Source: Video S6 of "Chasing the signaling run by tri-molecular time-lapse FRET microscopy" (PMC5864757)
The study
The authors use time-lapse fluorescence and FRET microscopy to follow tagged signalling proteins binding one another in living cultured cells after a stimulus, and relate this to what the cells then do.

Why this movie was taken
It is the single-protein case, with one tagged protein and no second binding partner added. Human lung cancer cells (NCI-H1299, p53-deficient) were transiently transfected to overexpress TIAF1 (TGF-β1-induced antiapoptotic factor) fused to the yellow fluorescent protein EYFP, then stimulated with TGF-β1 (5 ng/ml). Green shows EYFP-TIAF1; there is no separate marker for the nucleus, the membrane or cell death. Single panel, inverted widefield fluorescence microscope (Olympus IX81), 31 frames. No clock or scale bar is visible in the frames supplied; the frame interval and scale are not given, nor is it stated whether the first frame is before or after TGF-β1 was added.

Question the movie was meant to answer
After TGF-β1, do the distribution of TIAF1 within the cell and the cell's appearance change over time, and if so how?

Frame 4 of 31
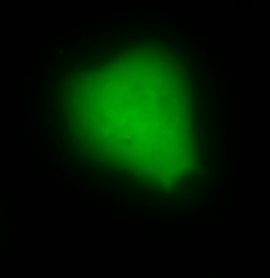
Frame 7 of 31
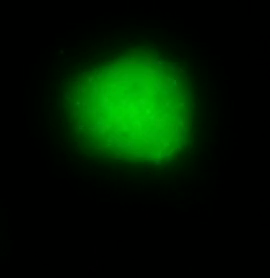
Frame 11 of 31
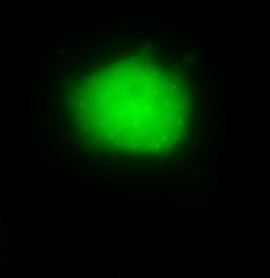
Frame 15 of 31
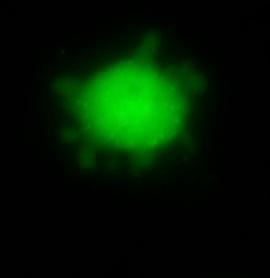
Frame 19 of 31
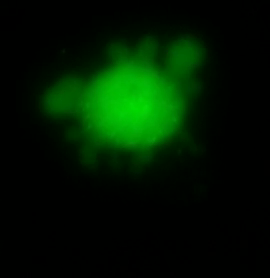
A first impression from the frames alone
The first lobes appear at the old cell footprint, some apparently apart from the body. Seen: several early dim bulbs lie close to the frame 1 outline, not on the contracted body. One forms at the tip of the former bulge, one near the former flank shoulder, one near the old upper-flank edge (frame 11), and two faint ones below the body along the former lower edge (frames 12-13). The last two look separated from the body by a dark gap. A thin process also points toward the withdrawn corner. A static speck outside the cell indicates little stage drift. Known: rounding cells leave retraction fibres tied to old adhesions. Inference: cytosol may first swell the anchored ends of such fibres or tethers, which later widen into lobes joined to the body. The old adhesion pattern would then set where balloons form. This revises the notes' simpler idea that all blebs lift off the body's cortex. Out-of-focus necks could hide ordinary continuous blebs.

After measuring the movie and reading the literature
Early bubbles outside a rounding, dying cell
In one dying lung cancer cell, small bubbles appear a short way outside the rounding body, but their positions match the cell's old outline no better than chance and most drift back inward, so they are most simply ordinary blebs, although two or three could be something else.

What cannot be tested comes first. This is one cell with one cytosolic marker in widefield; without membrane or adhesion markers and stacks, neither fibres nor attachment to the body can be shown, and no other movie repeats the experiment.

As the cell rounds up after TGF-beta1 it withdraws mainly its lower side, then throws out dim bulbs. The first reader proposed that these are old adhesion ends or retraction fibres swelling, later joined to the body.

The bulbs are real: eleven in frames 10-16, mostly appearing within one interval with no earlier rise. The source figure shows them too, including separate-looking lower dots.

The link to the old outline fails its test. A bulb placed almost anywhere just off the body lands near the old edge, because the cell contracts little except below. For all eleven, real bulbs are no closer to the outline than the same heights at random angles (p 0.27-0.53), and height does not follow the gap between body and outline. Simulated footprint-following bulbs were detected in 80-100% of runs. Against this, early subsets lean slightly towards the outline, with one of many tests at p=0.039; a weak preference in one cell cannot be excluded.

Separation from the body is claimed for two of eleven and is unresolved. The dips are about 10-18% deep, sit on halo and vanish by frames 14-15; bulbs that look attached dip similarly. But a synthetic neck shows that one of the two, S1, has no connection brighter than about 2-4 grey levels. That favours the first reader for this bulb.

Motion is the most informative result. By frame 17 the outer edge of seven of eight sites had moved inward by 2.5-10 pixels, while the body edge at most sites hardly moved; an outside speck moved about 1. One site moved out first, and S1 jumps outward in frame 18. Bulbs fixed to the dish should stay put. Stalks joined to the body would retract like this; tethers that had let go might too.

I conclude (about 70%) that these are ordinary blebs, some stalked; attachment and mechanism are inferred. Swelling tethers remain possible for up to three bulbs. The source reports blebbing without discussing position. The nearest opened precedent, the apoptotic footprint that rounds into vesicles, is anchored and distinct from blebbing. Nothing new is established.

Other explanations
1) Swelling of retraction fibres or tethers (first reader). FOR: S1/S2 lack a resolved neck; thin lower-right process; faint signal remains where the corner withdrew (3-4 grey levels against 1 in control area, may be halo). AGAINST: no outline preference across 11; no fibre seen beforehand; most bulbs move. Released elastic tethers could also recoil, so motion alone does not exclude it. As a rule for all bulbs about 7%; for S1, S2 or the process only, about 13%.
2) Substrate-fixed footprint vesicles (PMC12528690). FOR: rounding precedes bulbs. AGAINST: those stay anchored; these move and merge. About 4%.
3) Optical gap: necks in another focal plane or over the body. Compatible with the best explanation; untestable without stacks.
4) Drift, splice or compression. AGAINST: speck drift about 1 px over frames 12-18; bulbs persist; the sharper Fig. 3a shows them, including separate-looking lower dots at 2.5 h. About 2%.

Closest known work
Nearest opened: PMC12528690: apoptotic cells retract, leaving an F-actin-rich anchored footprint that rounds into about 2 um vesicles, distinct from blebbing. Same: retraction first, round bodies outside the cell. Differs: anchored, with membrane, actin and PtdSer markers; here unmarked bulbs move inward and merge.
PMC4490561 (opened): beaded apoptopodia of apoptotic monocytes; late, outward, not tied to an old outline.
PMC5532237 (opened): cell geometry predicts bleb sites in Dictyostelium; no adhesion footprint.
PMC9950420, PMC7617726 (abstract openings only): swelling of retraction fibres into migrasomes; nearest to the proposed mechanism.
PMC6733429 (opened): group's TIAF1 review; passages read give no bleb positions. Original report of the video searched for, not found.
Left as new: nothing established; only the unresolved state of two or three bulbs.

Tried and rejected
Maximum-gradient and 50% edges: noisy or too-inner outlines, no preference. Threshold outlines 20/30/45/70 with rotation, random-angle and permutation nulls plus simulated positive control: no robust preference. Pre-existing signal at bulb sites: none except the top bulge. Synthetic neck at S1: leaves only a very dim neck possible. Drift or dimming as the cause of inward motion: speck and outer-edge checks speak against it, but at bulb-free lower-right angles the body edge itself still recedes 4-8 px, so motion of the lower-right process was not interpreted.

